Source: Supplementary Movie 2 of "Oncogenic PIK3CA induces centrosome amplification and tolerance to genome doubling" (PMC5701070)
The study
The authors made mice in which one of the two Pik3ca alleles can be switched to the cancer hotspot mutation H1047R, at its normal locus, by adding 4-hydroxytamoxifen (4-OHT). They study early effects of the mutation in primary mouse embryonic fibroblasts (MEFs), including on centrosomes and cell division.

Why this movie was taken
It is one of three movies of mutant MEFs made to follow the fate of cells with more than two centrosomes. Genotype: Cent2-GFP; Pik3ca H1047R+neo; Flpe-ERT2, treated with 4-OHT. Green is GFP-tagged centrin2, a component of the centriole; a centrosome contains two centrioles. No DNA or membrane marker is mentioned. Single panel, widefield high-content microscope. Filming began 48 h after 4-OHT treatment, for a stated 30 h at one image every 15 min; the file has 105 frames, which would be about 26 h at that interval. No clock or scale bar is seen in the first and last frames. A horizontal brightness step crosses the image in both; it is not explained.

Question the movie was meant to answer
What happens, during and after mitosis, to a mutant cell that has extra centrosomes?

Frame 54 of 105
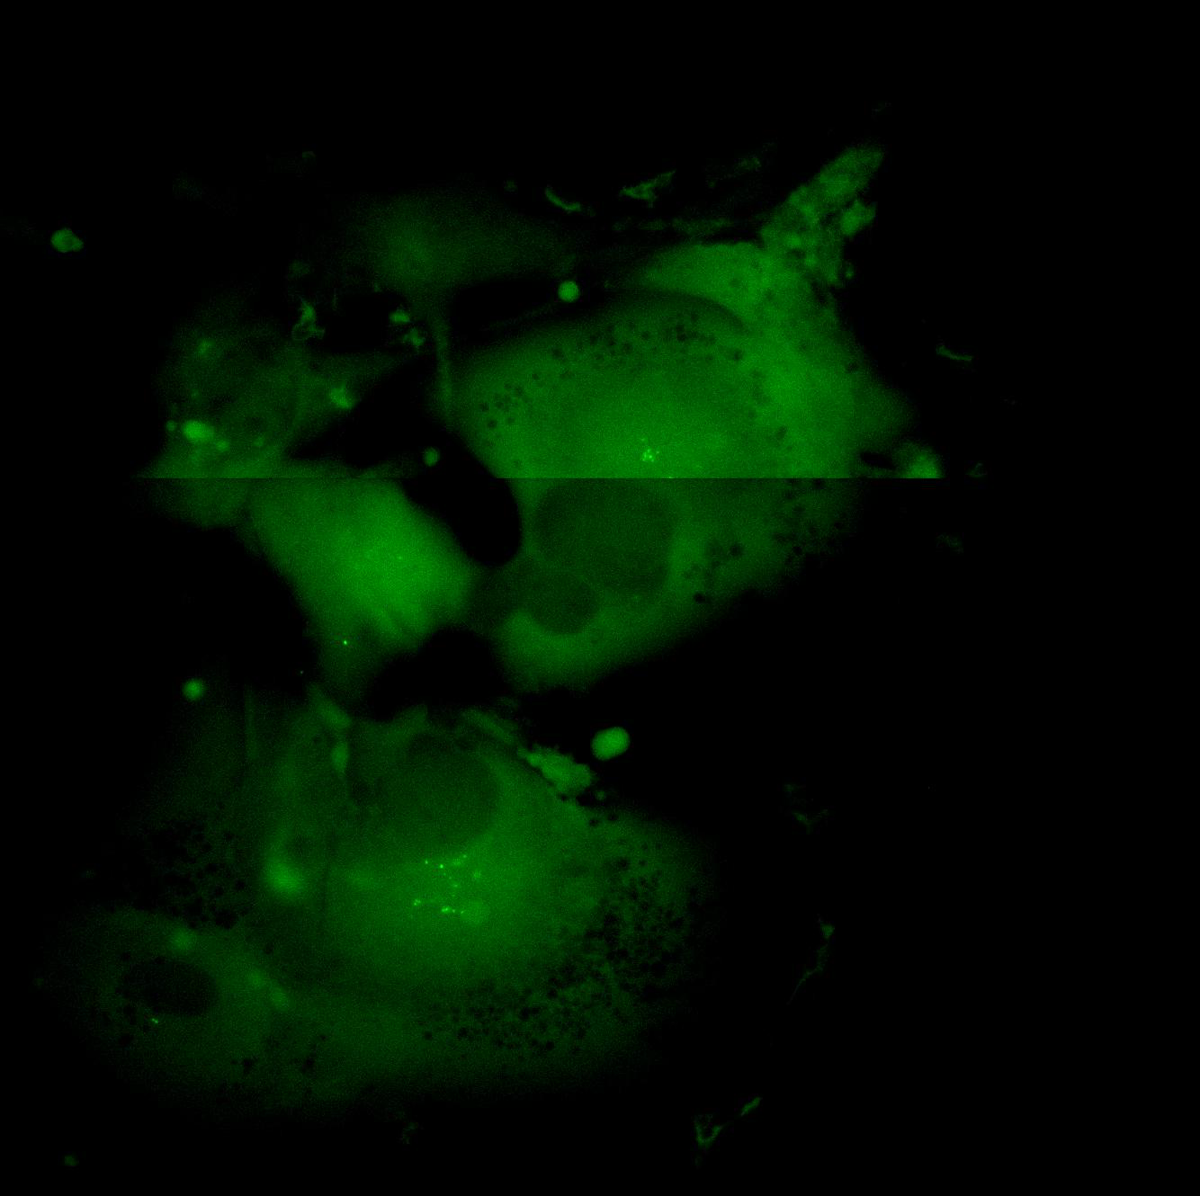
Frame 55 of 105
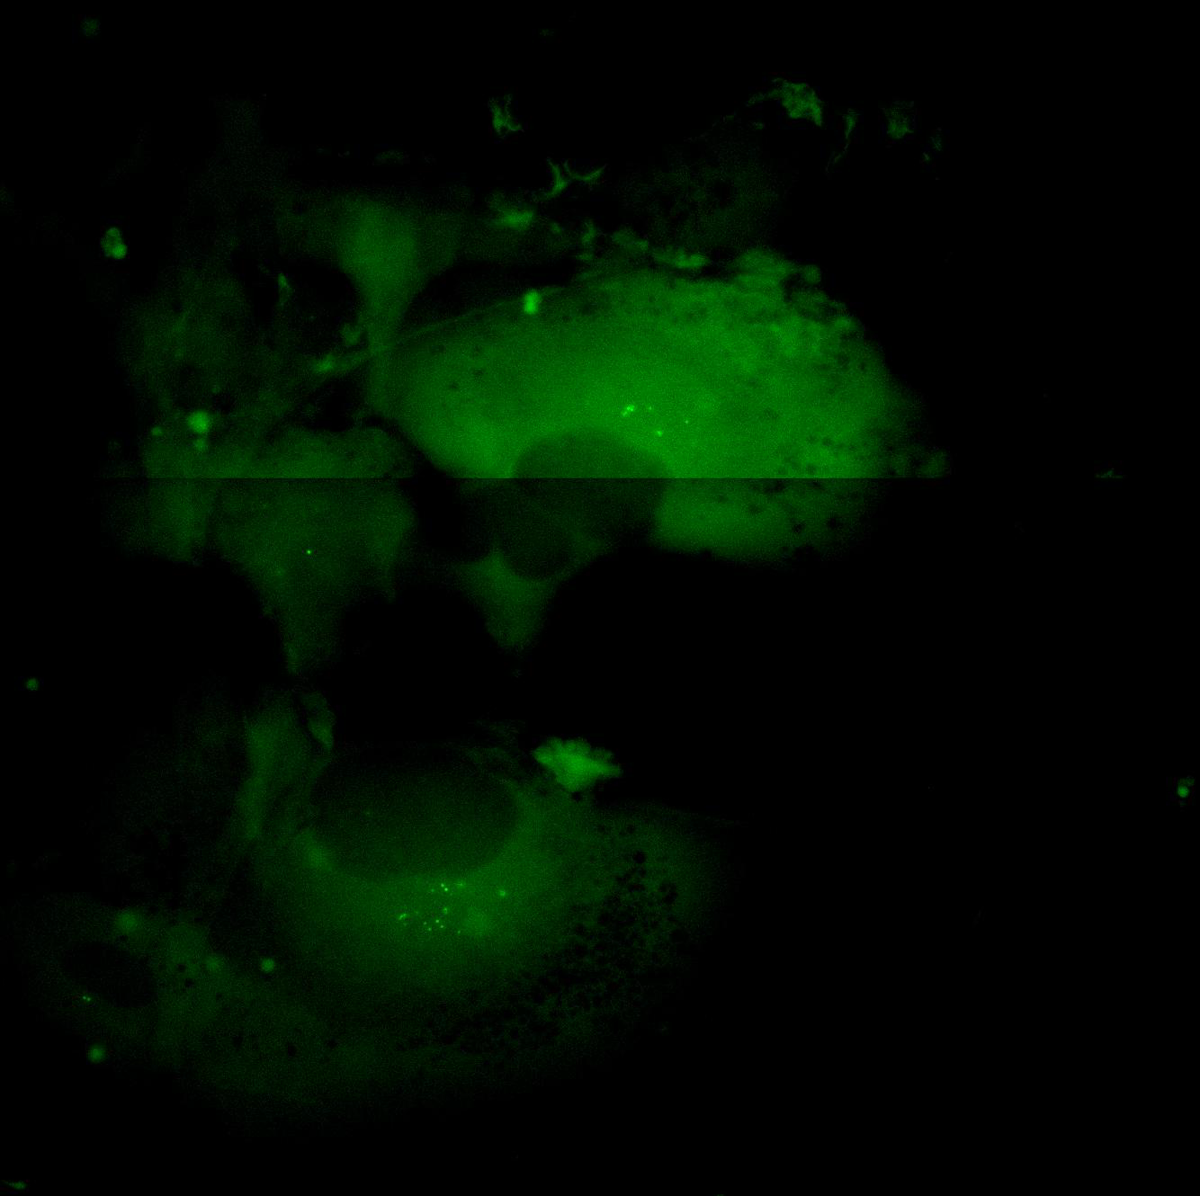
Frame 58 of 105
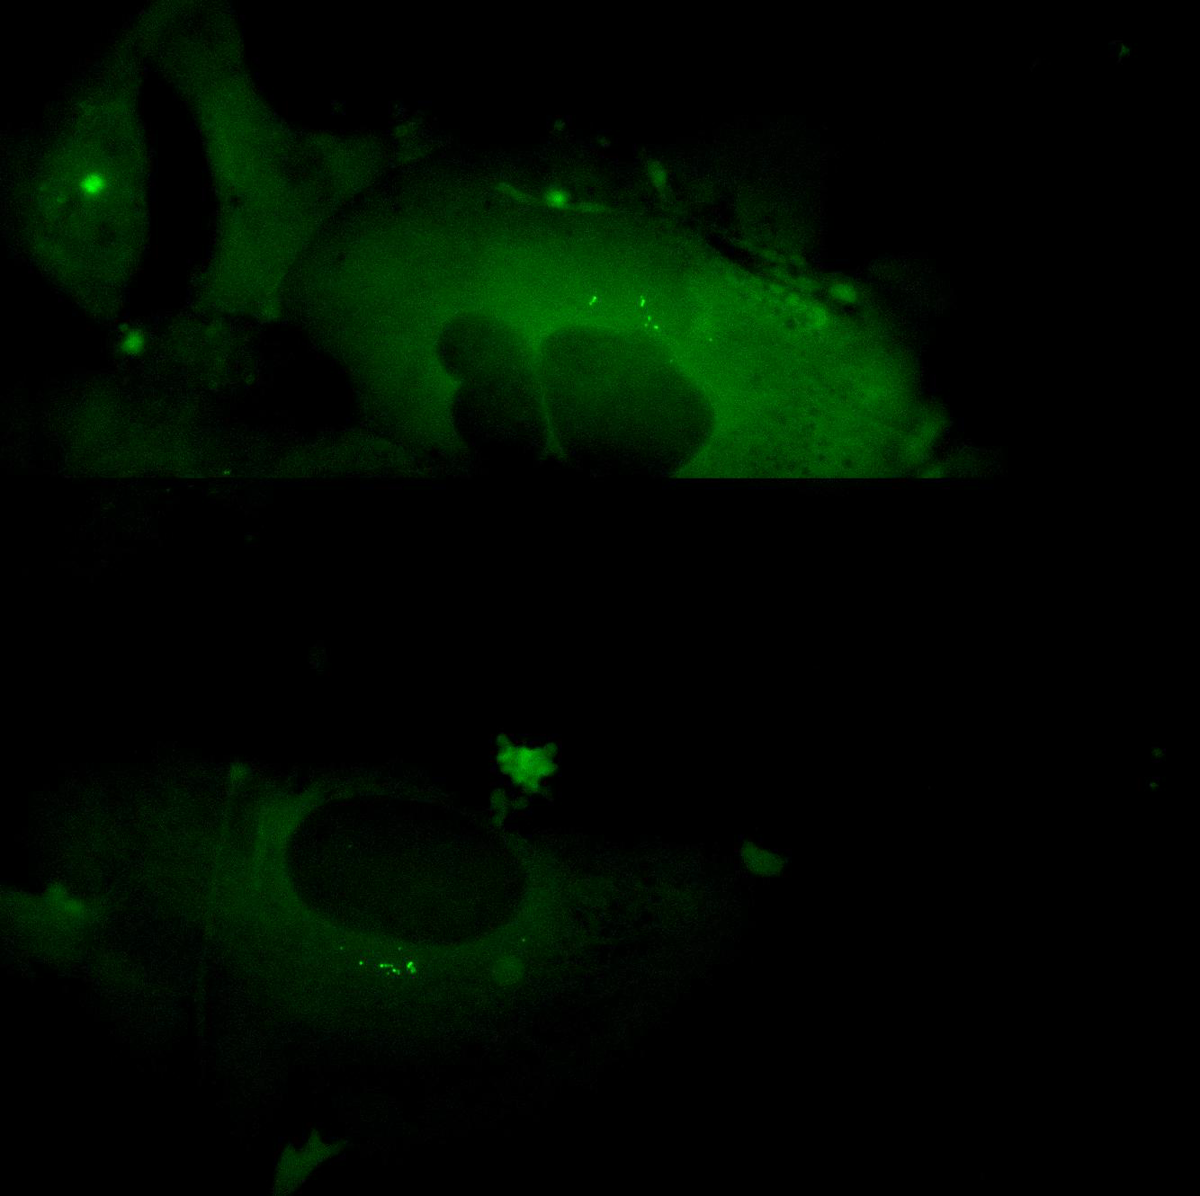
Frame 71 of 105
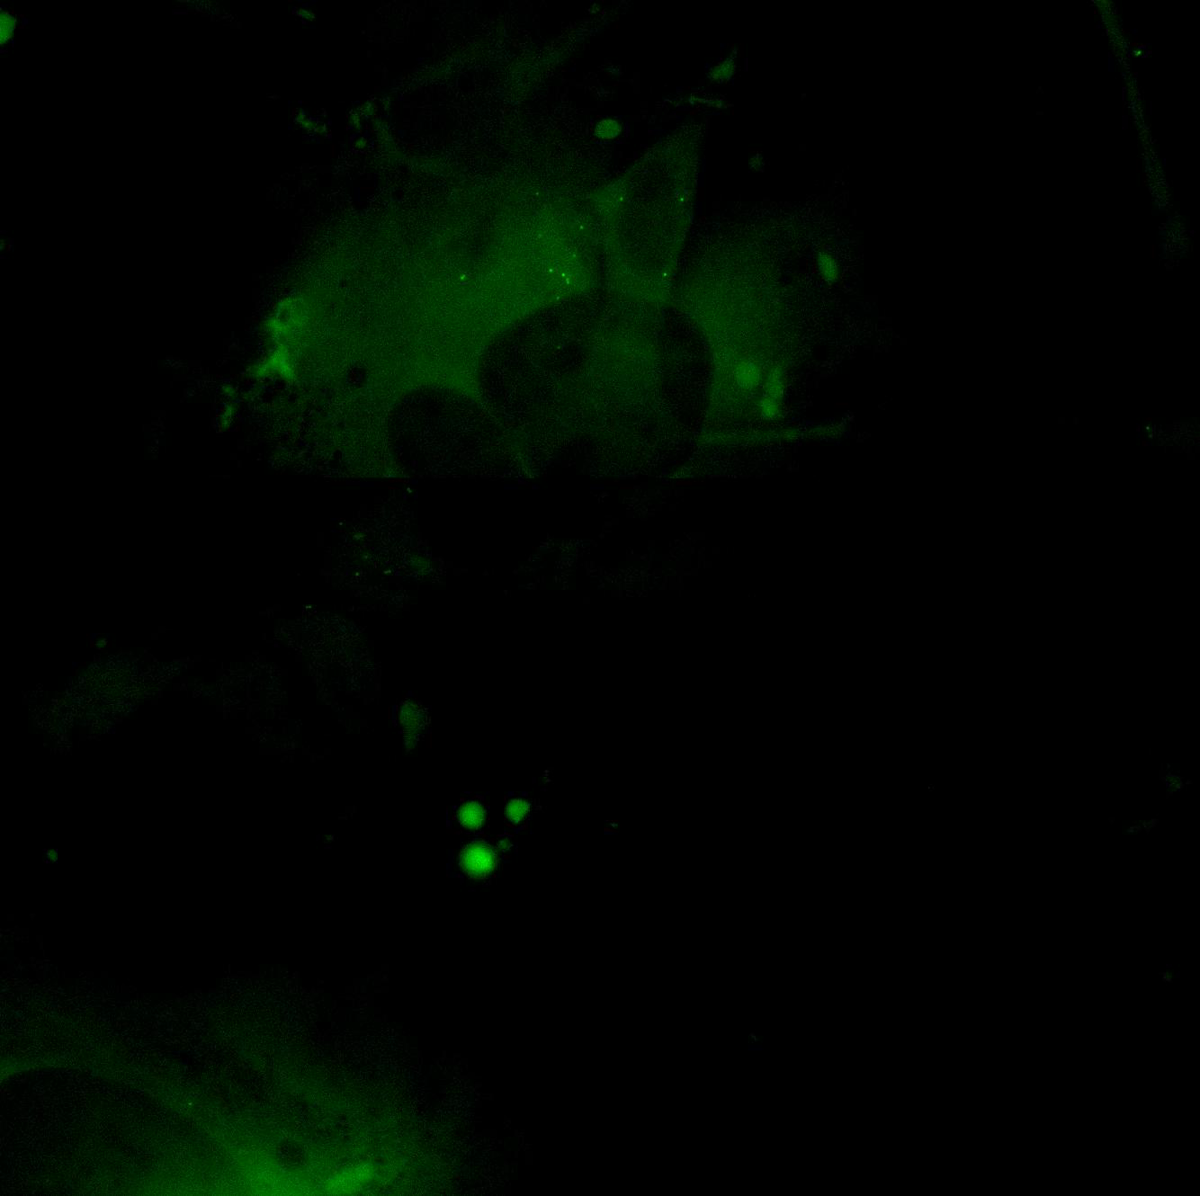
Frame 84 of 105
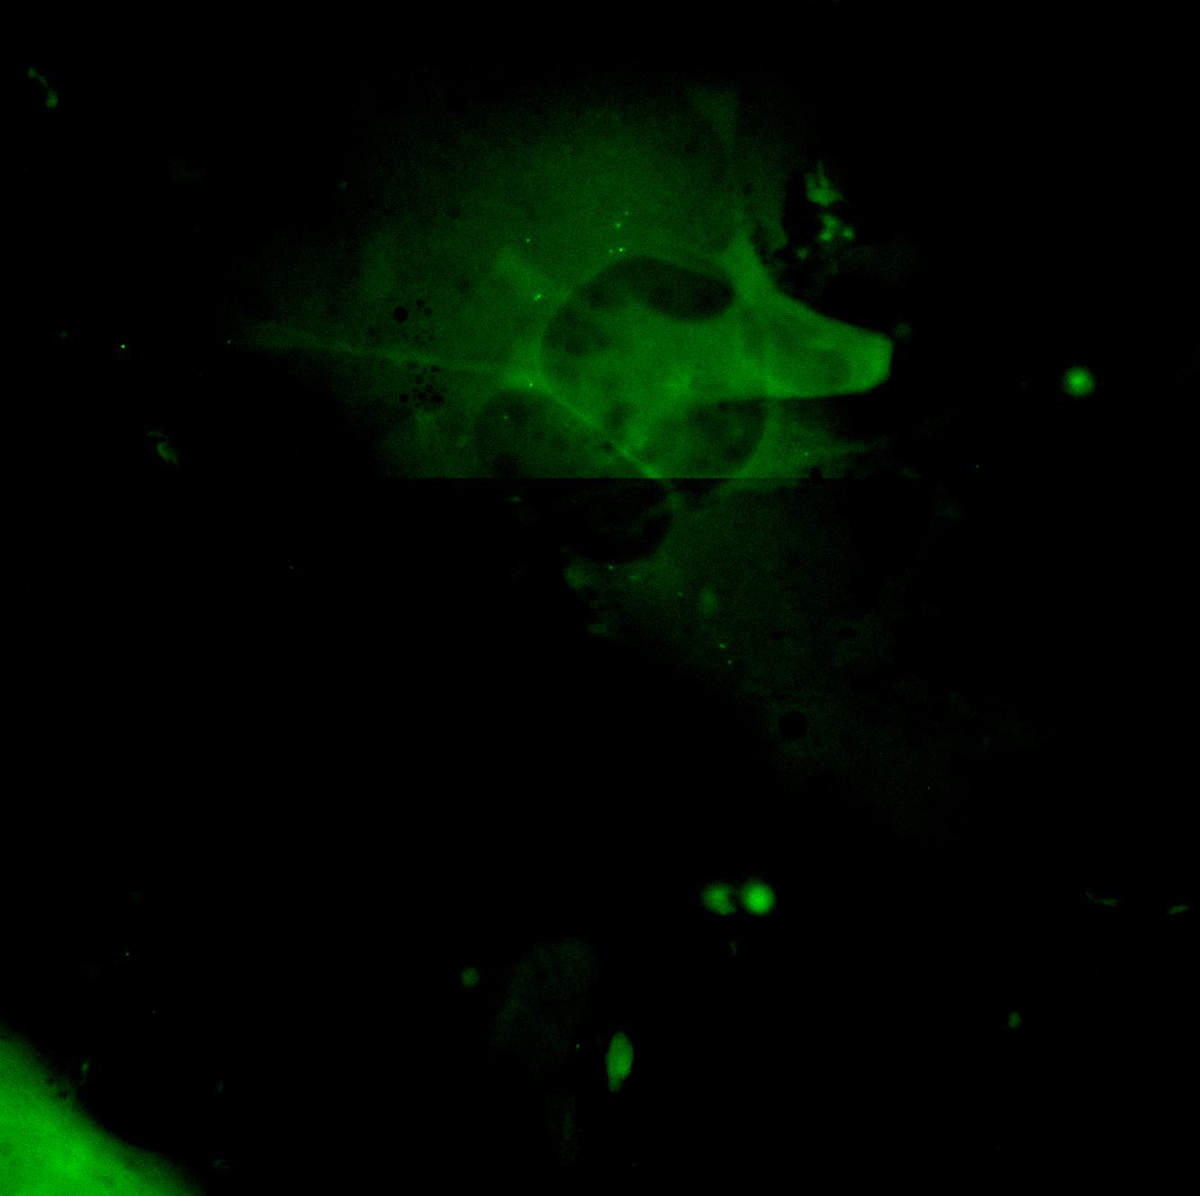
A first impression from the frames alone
New nuclei start almost empty of centrin2-GFP and slowly fill during interphase. Seen: at frames 57-66 the daughters' nuclei are nearly black against the cytoplasm. By frames 89-102 the upper nuclei approach cytoplasmic level and GFP-poor spots stand out inside them. The mother's nucleus before mitosis was also partly filled, with spots. The large nucleus of the probable returning lower daughter looks filled too. Known: centrin2 also has nuclear partners (XPC, TREX-2) and is small enough to enter nuclei. Inference: nuclear centrin2 may rise slowly over many hours after mitosis, so the nucleus/cytoplasm ratio could act as a rough clock of time since division. Cytoplasm thickening over the nucleus could produce part of the change.

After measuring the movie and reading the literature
Daughter nuclei look emptier early than late
After this one cell divides, its daughters' nuclei look almost free of the green centriole protein and two of them later look filled, but only one of three shows it in a measure that ignores the image's arbitrary black level, so a slow nuclear clock is not shown.

What the claim needs and lacks: optical sections, a free fluorophore, a known black level and a cell-cycle marker. None exists here, and my attempt to recover the black level failed.

The daughters' nuclei do look nearly empty early. In the large upper nucleus the raw nucleus/cytoplasm ratio rises from about 0.3 (frames 60-62, some 2.5 h after cleavage at frame 51) to 0.8-0.9 (frames 91-97); the mother was at 0.72-0.77 in frames 1-13.

That ratio is unsafe. Most of the image is clipped to zero and the seam is largely an additive step of about 40 levels. In frame 13 the mother's single nucleus reads 0.77 above the seam and 0.44 below it. Adding 40 levels back would turn the early 0.3 into nearly 0.6.

I therefore used the difference between cytoplasm and nucleus, which an additive offset cannot change. It falls in 1 of 3 new nuclei. The large upper nucleus goes from 39-48 levels to about 20 and then 9-18, and its GFP-poor spots deepen from 4-5 to 9-14, though hand patches at frames 88-93 still give 22-31 and spot depth was already 8 at frames 57-58. The small upper nucleus, in the same cytoplasm, keeps a gap of 19-29 while both compartments brighten by 60-70, as light from a thickening cell would do. The lower daughter shows no filling over the roughly 3 h it can be followed, apart from a hint as it leaves the frame.

Nor is the change steady. At frame 63 both upper nuclei fill in one frame and largely empty again, while the lower one is unchanged. Dots stay sharp, so the cause is untested, but the swing is as large as the proposed trend.

In Movie 1, by eye, 0 of 2 daughters have a dark nucleus soon after division. Small neighbours in the main movie have dark nuclei too, with unknown history.

The paper uses GFP to count centrosomes and score division on a widefield system. Nuclear centrin-2 and its dependence on XPC are known (PMC3737541); I found no report of its timing after mitosis.

Conclusion: the appearance is real; clipping and cell geometry are the likeliest main cause (about 60%, inferred). Genuine nuclear entry remains possible (about 30%). A clock over many hours is not supported.

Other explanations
1) Real exclusion at mitotic exit followed by nuclear entry (about 30%, of which a slow multi-hour course about 20%). For: A's falling gap and spots, 1 of 3 nuclei; return towards the mother's look; centrin-2 is known in nuclei. Against: B and the lower daughter, jumps at 63 and 72, Movie 1. Spots could also appear because chromocentres re-form. 2) Focus change of separately acquired tiles (about 10% as main cause). For: both upper nuclei jump at 63, the lower cell does not. Against: dots and nuclear edge stay about as sharp at 62-64. 3) Nuclear rupture at 63 (<5%): two nuclei change together and largely revert in one frame. 4) Bleaching: would not raise nuclei. 5) Darkness is not shown to mark new daughters: neighbours at 54, 90, 103 have dark nuclei (8 vs 29, 3 vs 18, 1 vs 9), division history unknown, and the one at 103 reads 14 vs 24 two frames later, again an offset-like change.

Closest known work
Nearest, opened at passages: PMC3737541: centrin-2 in human fibroblasts is in nucleus, cytoplasm and centrosome, nuclear localization depending largely on XPC. Same: nuclear centrin-2. Differs: stained cells, no time since mitosis. PMC3699651 (opened at passages): XPC-dependent nuclear centrin2 discussed; GFP-XPC nuclear in interphase, dispersed in mitosis. PMC12307541 (abstract only): Giardia centrin 2 in interphase nuclei. What would be left as new is only the timing after mitosis, which this movie does not establish. Six searches returned no such timing.

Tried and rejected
Noise-variance estimate of black level failed. First profile script gave no output, rerun as a check, whose output was cut after mother frame 28. Small-nucleus script crashed, rerun in a check. Dot sharpness as focus test found no clear shift at 63. Frames 69-86 are contaminated by overlying cells. Raw n/c rejected as evidence because it depends on the black level.

